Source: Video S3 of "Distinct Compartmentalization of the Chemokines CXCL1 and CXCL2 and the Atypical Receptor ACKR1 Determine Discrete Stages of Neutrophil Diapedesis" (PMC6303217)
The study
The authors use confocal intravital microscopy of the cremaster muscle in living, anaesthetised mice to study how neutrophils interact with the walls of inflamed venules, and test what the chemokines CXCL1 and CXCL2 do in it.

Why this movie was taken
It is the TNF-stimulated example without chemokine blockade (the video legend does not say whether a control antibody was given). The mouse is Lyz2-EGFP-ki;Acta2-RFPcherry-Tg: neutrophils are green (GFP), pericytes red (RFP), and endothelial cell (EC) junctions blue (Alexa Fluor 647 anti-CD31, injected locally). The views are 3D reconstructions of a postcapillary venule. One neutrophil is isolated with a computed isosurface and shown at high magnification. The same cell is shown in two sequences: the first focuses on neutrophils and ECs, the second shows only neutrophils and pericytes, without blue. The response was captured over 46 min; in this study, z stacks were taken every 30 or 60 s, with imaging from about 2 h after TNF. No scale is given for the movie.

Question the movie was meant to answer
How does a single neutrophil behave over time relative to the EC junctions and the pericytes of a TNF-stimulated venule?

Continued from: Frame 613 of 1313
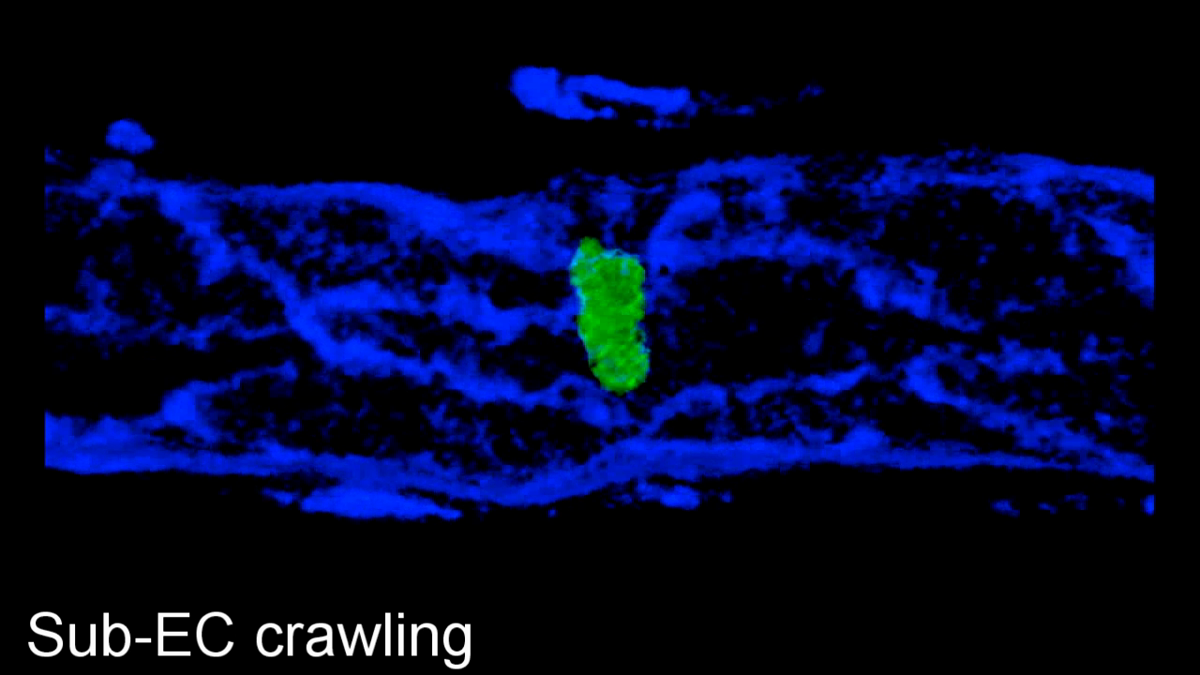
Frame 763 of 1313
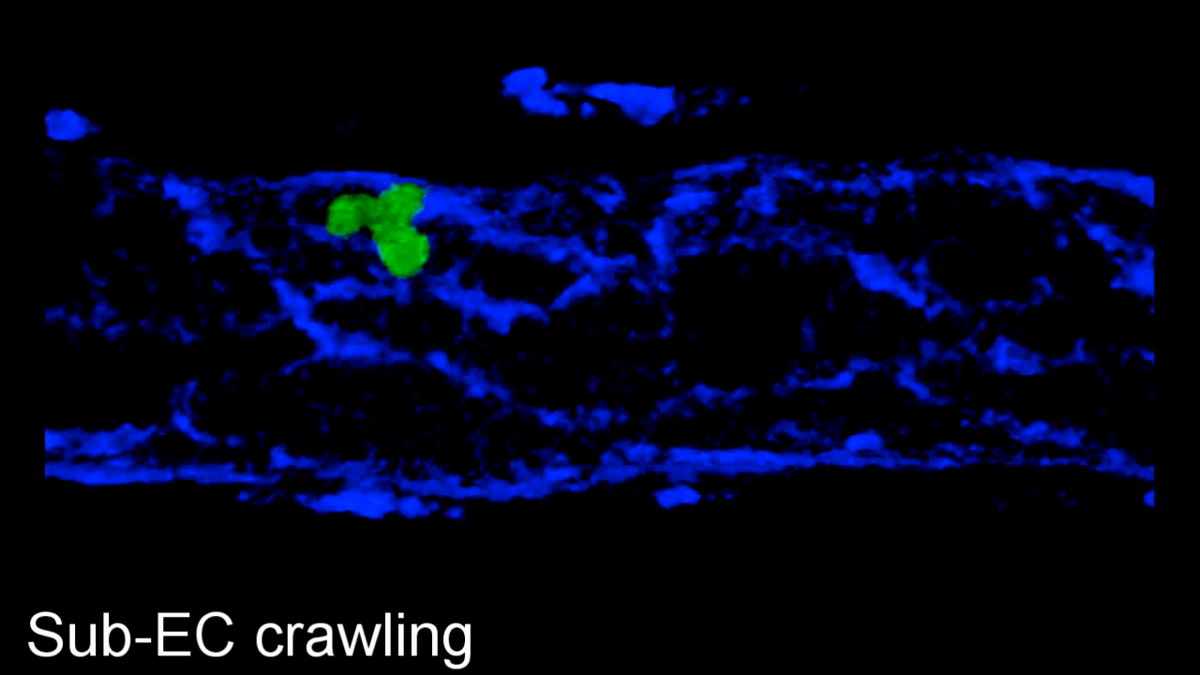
The neutrophil ends its sub-EC crawl by splitting into two connected-looking parts, probably the start of its passage through the next layer. It first shifts toward one vessel margin, compact with a short CD31-overlapped tail, then moves back and stretches across the vessel axis. A small round lobe then appears beside its body and enlarges over three successive time points, while the body shortens and becomes ragged. The cell then holds still, with a thin CD31 strand between the parts. From the tissue side, the smooth lobe stands clear and nearest to us.

Cytoplasm moving through a narrow pore would produce this exchange, with the linking neck too thin to see. The pore is probably in the pericyte layer, which is hidden here; a cell bent under an endothelial junction, or partly re-entering it, could look similar.

The image then blanks and the cell reappears near the opposite margin with three lobes. That is not migration: its shape, position and the junction pattern match the time point just before crawling began, so the authors are restarting the sequence. CD31 thins while this cell stays frozen, having held steady during the crawl, so it is a display fade and the junctions are not being lost.

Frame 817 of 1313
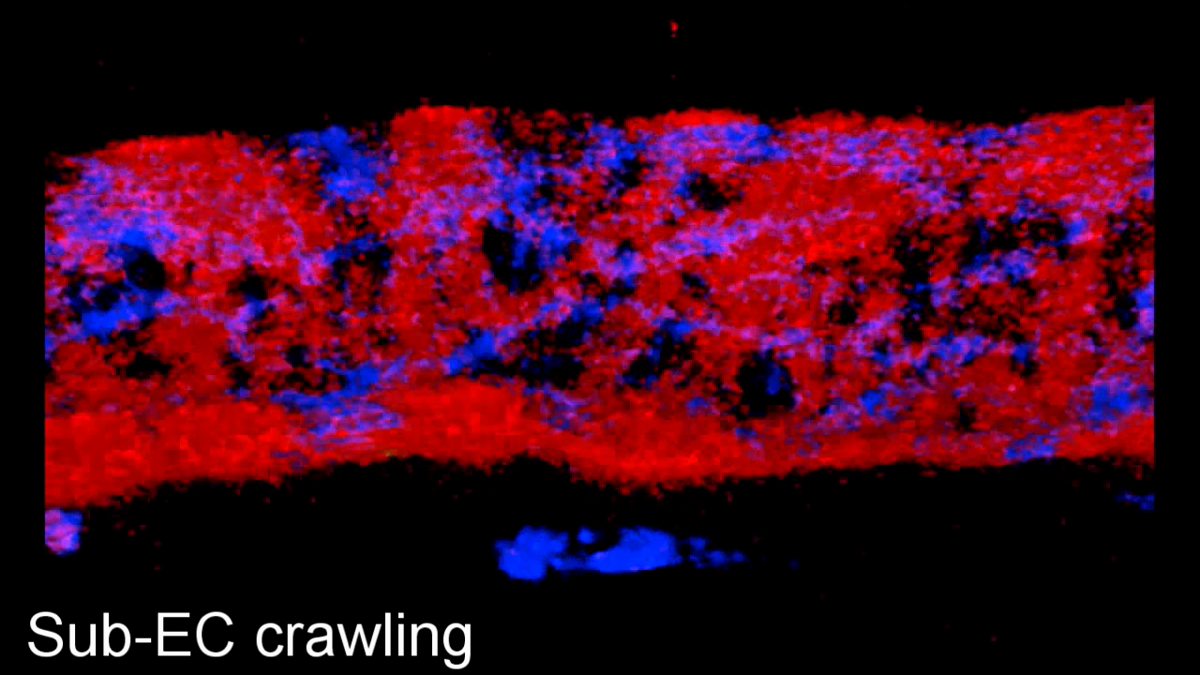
The neutrophil lies between endothelium and pericytes here, without having left the wall. It keeps its three lobes while the pericyte sheath is restored, so this is one time point, the one at which crawling begins. The restored sheath gives the most direct evidence of depth so far: lobes that were unbroken without it are now overlaid by Acta2-RFP across more than half of their area, with small dark openings beside them. Seen from the tissue, that is what a cell beneath the pericytes should look like. It also supports the earlier reading of this face as the outer one, on which the same cell had no CD31 in front of it. Larger sheath openings, some crossed by CD31, lie further along the vessel; the cell has not entered one.

As the vessel turns, the neutrophil slides to its margin and disappears behind the thick near rim of the sheath, while the CD31 patches outside the vessel change margin. The view is turning from tissue to lumen, so this brief disappearance says nothing about depth.

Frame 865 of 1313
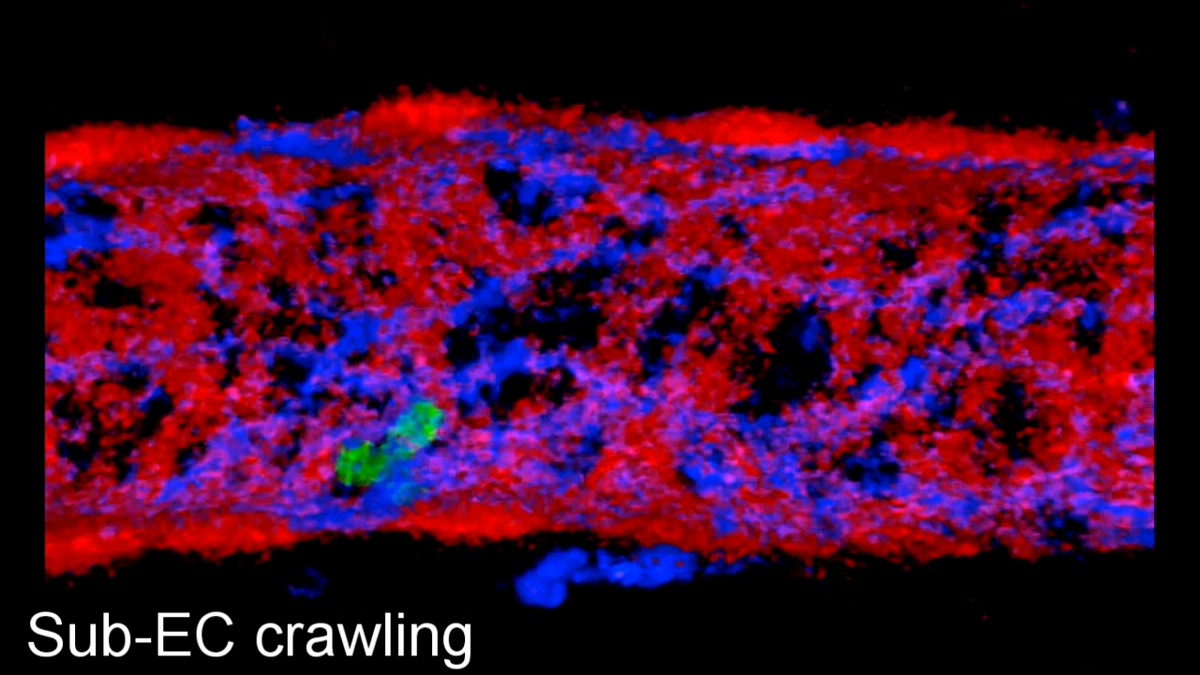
The neutrophil does not visibly crawl or leave here. It comes back into view as the vessel turns, then holds one shape and place, so this is probably still a single time point. Its return shows that the rim of the wall had hidden it last time, and that it had not left.

This angle shows more about its contacts. One lobe is clear GFP and borders a small dark gap in the pericyte signal. A second lobe and a fainter part mix with CD31 signal. The view is again from the lumen into the open half-vessel, so that CD31 is probably endothelial junction lying over a cell beneath it, which fits the sub-EC label. With Acta2-RFP over the cell from the tissue side and CD31 over it from the luminal side, the two views together place it between the layers. The clear lobe could lie under an endothelial cell body, where CD31 is sparse, or be probing the small gap.

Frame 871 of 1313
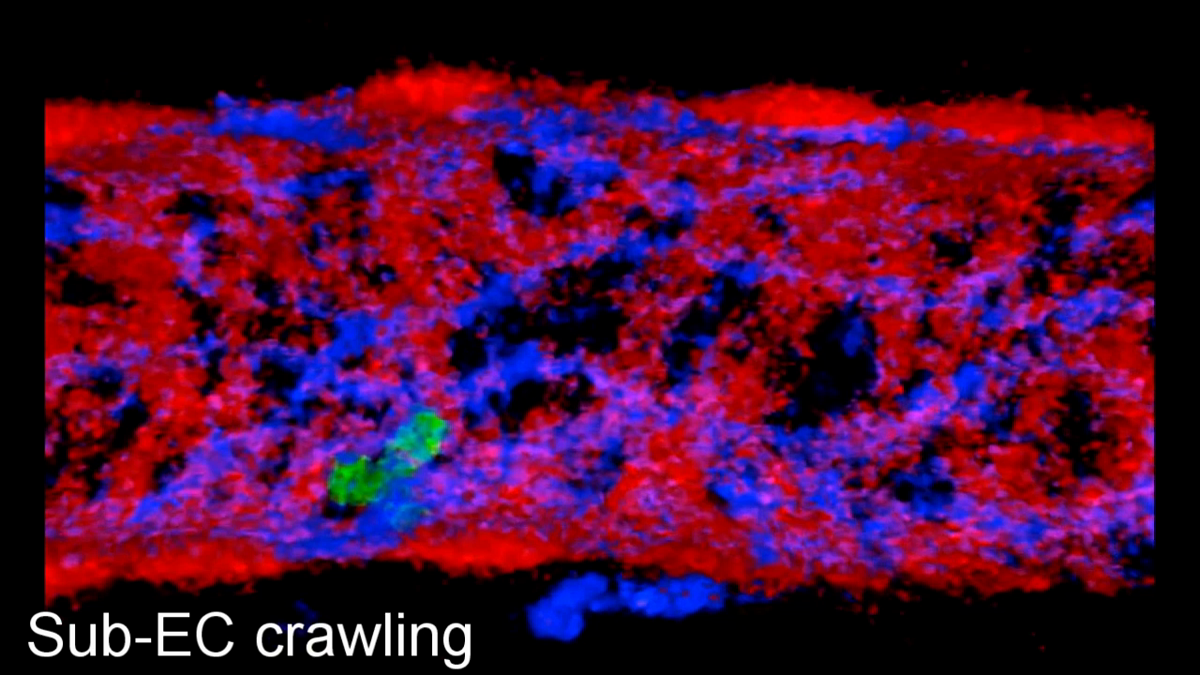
The neutrophil stays still: its lobes, the small dark gap beside the clear lobe and the surrounding pericyte openings all enlarge together as the view closes in, so this is probably still the same time point. There is no new evidence of crawling or exit.

The closer view does show that CD31 overlap is graded along the cell: almost none on the lobe by the gap, some on the second lobe, and most on the faint part. A cell lying obliquely in the wall, or passing beneath a junction along part of its length, would look like this, but the overlap cannot give depth. The largest openings in the pericyte sheath lie further along the vessel, with CD31 still visible within some, which suggests endothelium spans places where Acta2-RFP is sparse. If the cell is searching for an exit, the small gap is the nearest candidate, but it has not visibly entered it.

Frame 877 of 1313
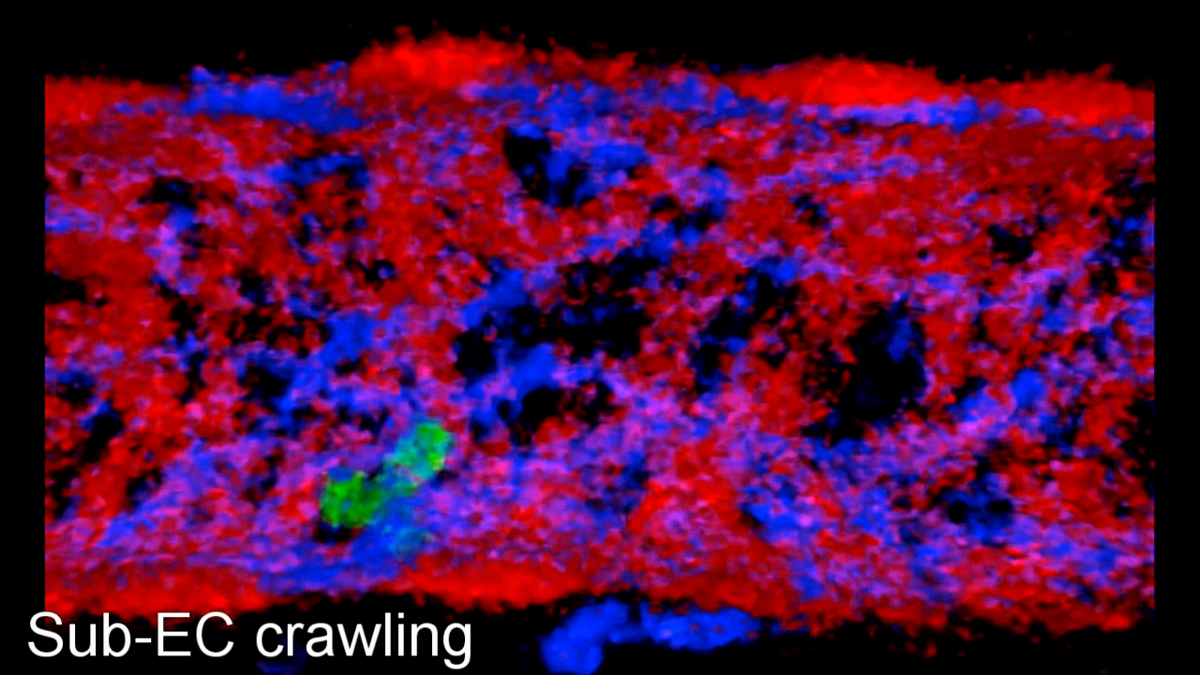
The neutrophil neither crawls nor exits in this interval. Its two main lobes, its fainter CD31-overlaid part and the small gap beside it enlarge in step with the wall, so this is probably still the same time point. The pericyte openings are not widening either; they only grow with the view.

The layering of the wall does help with viewpoint. Along the upper vessel margin, Acta2-RFP forms the outer rim with a CD31 band just inside it, as expected of endothelium lined by pericytes. Across the open face, CD31 often overlies the pericyte signal. Both fit a view from the lumen, though the rim alone would look similar from outside. If so, CD31 over the second lobe and the faint part places them beneath endothelium, consistent with the sub-EC label, while the clear lobe's depth stays uncertain.

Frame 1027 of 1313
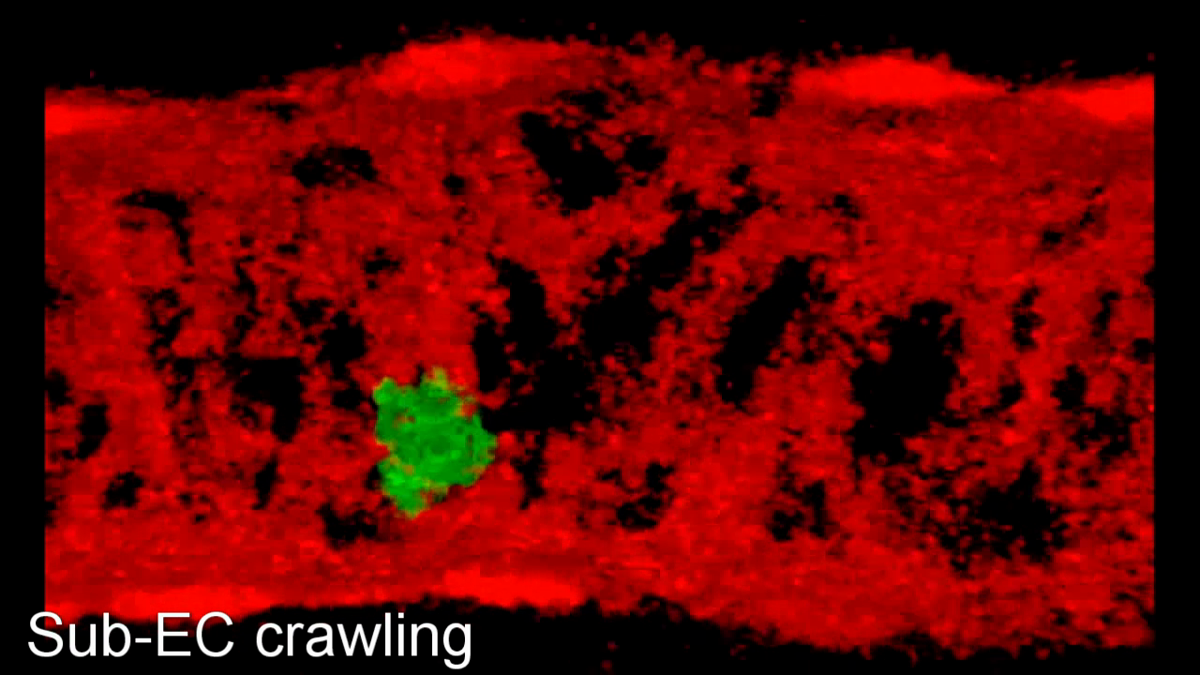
The neutrophil is crawling again, along the inner face of the pericytes, and it reverses as it goes. From its three-lobed pause it shifts toward the large sheath opening and stretches along the vessel, falls back as two broad lobes, then returns as a compact cell at that opening's edge. It has left the small gap I called its nearest candidate exit, and it has not visibly entered the larger one. This fits protrusions sampling the sheath, perhaps guided by chemokine held on pericytes; in other work, pericyte-derived CXCL1 and ICAM-1 support such crawling (PMC6530229).

With CD31 hidden, the faint part proves to be a full lobe, and almost no Acta2-RFP covers the cell. CD31 in front of it and pericytes behind place it between the two layers, viewed from the lumen, strengthening the sub-EC reading.

This is the same out-and-back course, step for step, as the one seen from the tissue side at frame 613, so it adds the pericyte track beneath the cell and is not a second search.

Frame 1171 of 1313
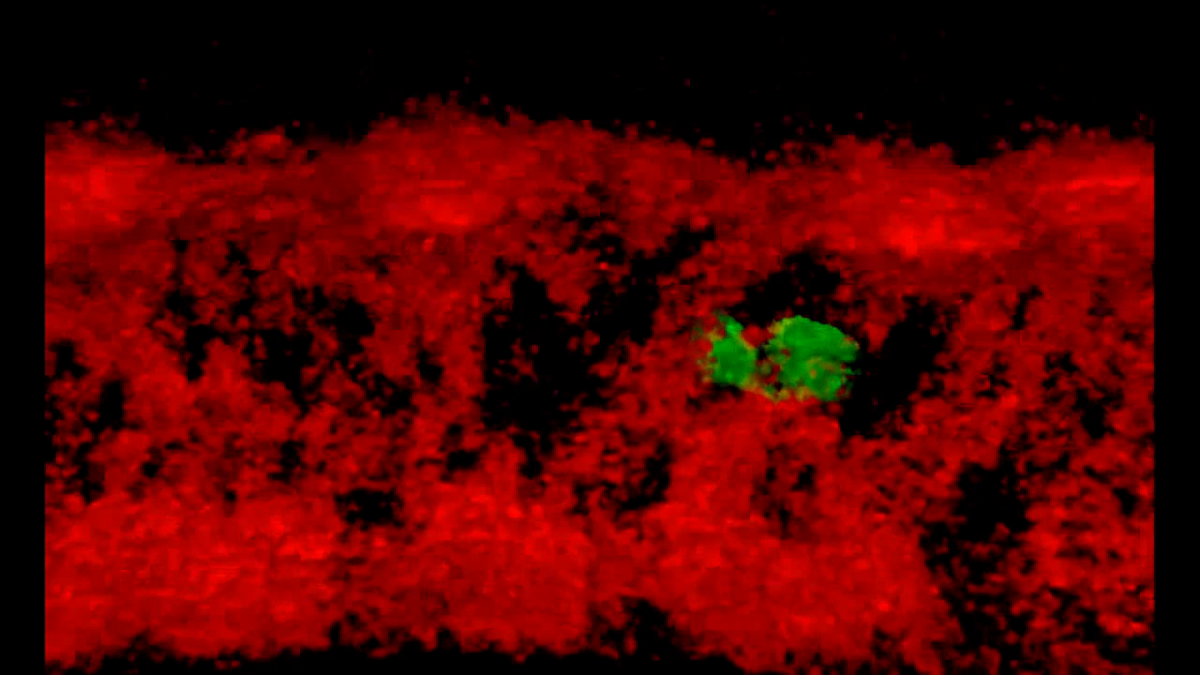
The neutrophil ends its sub-EC crawl and probably begins to push through the pericyte sheath. It first skirts the large opening and rests compactly at its edge, passing it by, then moves on, stretches across the vessel axis and shifts toward one margin. It turns back, and a small lobe then separates from its body and persists through the last three time points, while the body shrinks, losing about 40% of its visible area in the final step. The sub-EC label then disappears and the view tilts while this two-part form persists.

The lobe lies over a small opening in Acta2-RFP, at one end of a slanted gap; that spot was already mostly clear of pericyte signal when crawling began, long before the cell arrived. The body lies mainly over pericyte. In this lumen view the lobe's edges become fringed by Acta2-RFP, and pericyte signal runs between the two parts, as expected if the lobe is passing behind a pericyte process with a thin neck linking it to the body. So the cell probably uses an existing gap. In other work, neutrophils prefer certain gaps rich in CXCL1 and ICAM-1 (PMC6530229). The slanted gap's outline fluctuates throughout, so widening is unproven.

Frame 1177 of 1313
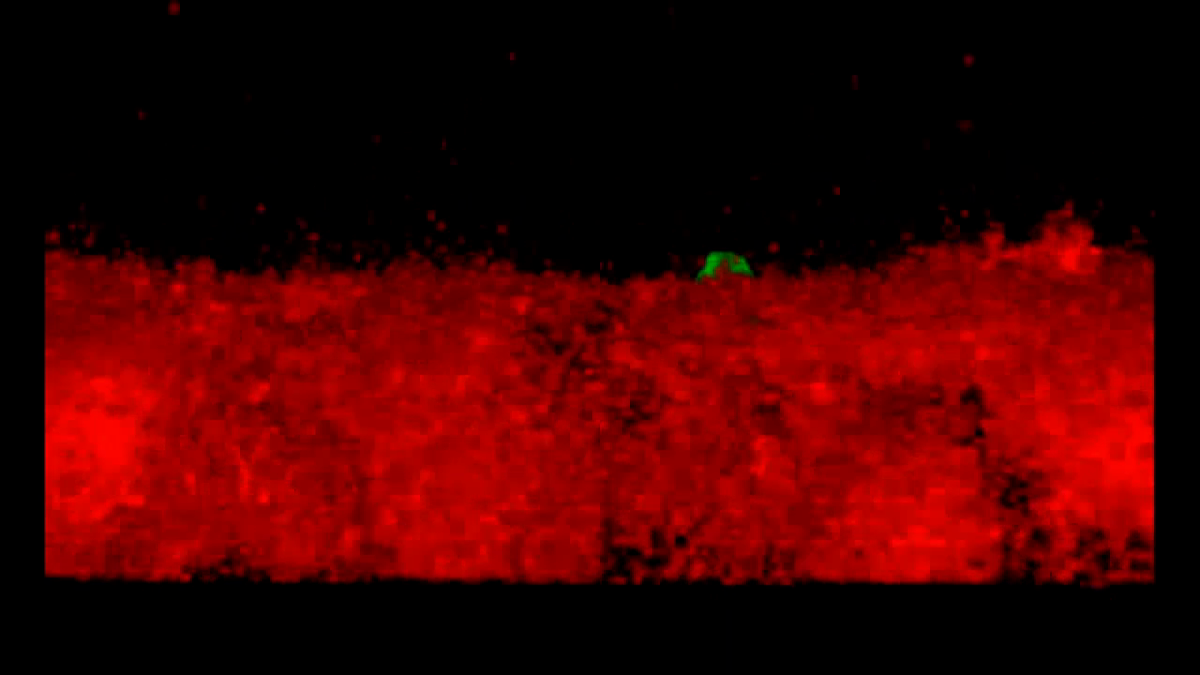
The neutrophil has probably begun to breach the pericyte sheath: one part of it now stands outside while the rest stays within the wall. The cell is not shown moving. Its two-part form persists as the vessel turns to a side view, so this is probably the same time point seen from a better angle.

During the turn the near wall slides across the larger body, as the rim of a half-vessel opened toward us would, which supports the luminal viewpoint. In profile, a small GFP cap projects beyond the sheath's outer contour and the rest is hidden. Along the vessel it lines up with the small lobe, so that lobe leads into the tissue, as its place over a small sheath opening suggested, with the larger body probably following through a narrow neck. Blur in depth or weak Acta2-RFP at the rim could exaggerate the protrusion.

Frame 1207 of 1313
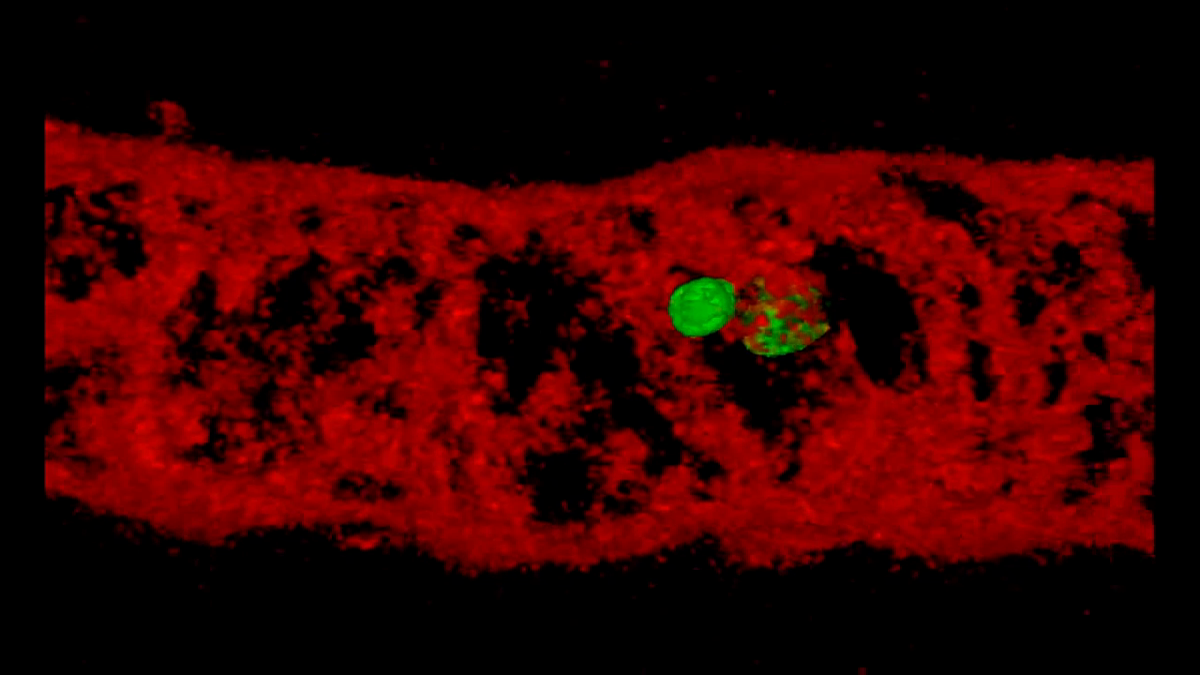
The neutrophil is partway through the pericyte sheath: one compact lobe stands in the tissue while the rest of the cell is still held in or under the pericyte layer. The cell hardly changes; the vessel turns on from profile until its outer face is toward us. The lobe that only showed as a cap is now a smooth, round, fully exposed body, whereas Acta2-RFP overlies and breaks up its partner, as expected if pericyte processes lie in front of it. Some of that raggedness belongs to the cell or its computed surface, since the partner was already a little broken with pericytes hidden at frame 763. The profile view makes a breach at the small lobe the best reading.

The lobe now covers the small opening it lay over, so the opening and the linking neck cannot be seen, while larger openings nearby go unused. In other work, neutrophils leave through gaps between pericytes, where these meet thin basement membrane, rather than through pericyte bodies (PMC6530229). At the end, the cell shifts together with the surrounding openings, so that is not crawling.

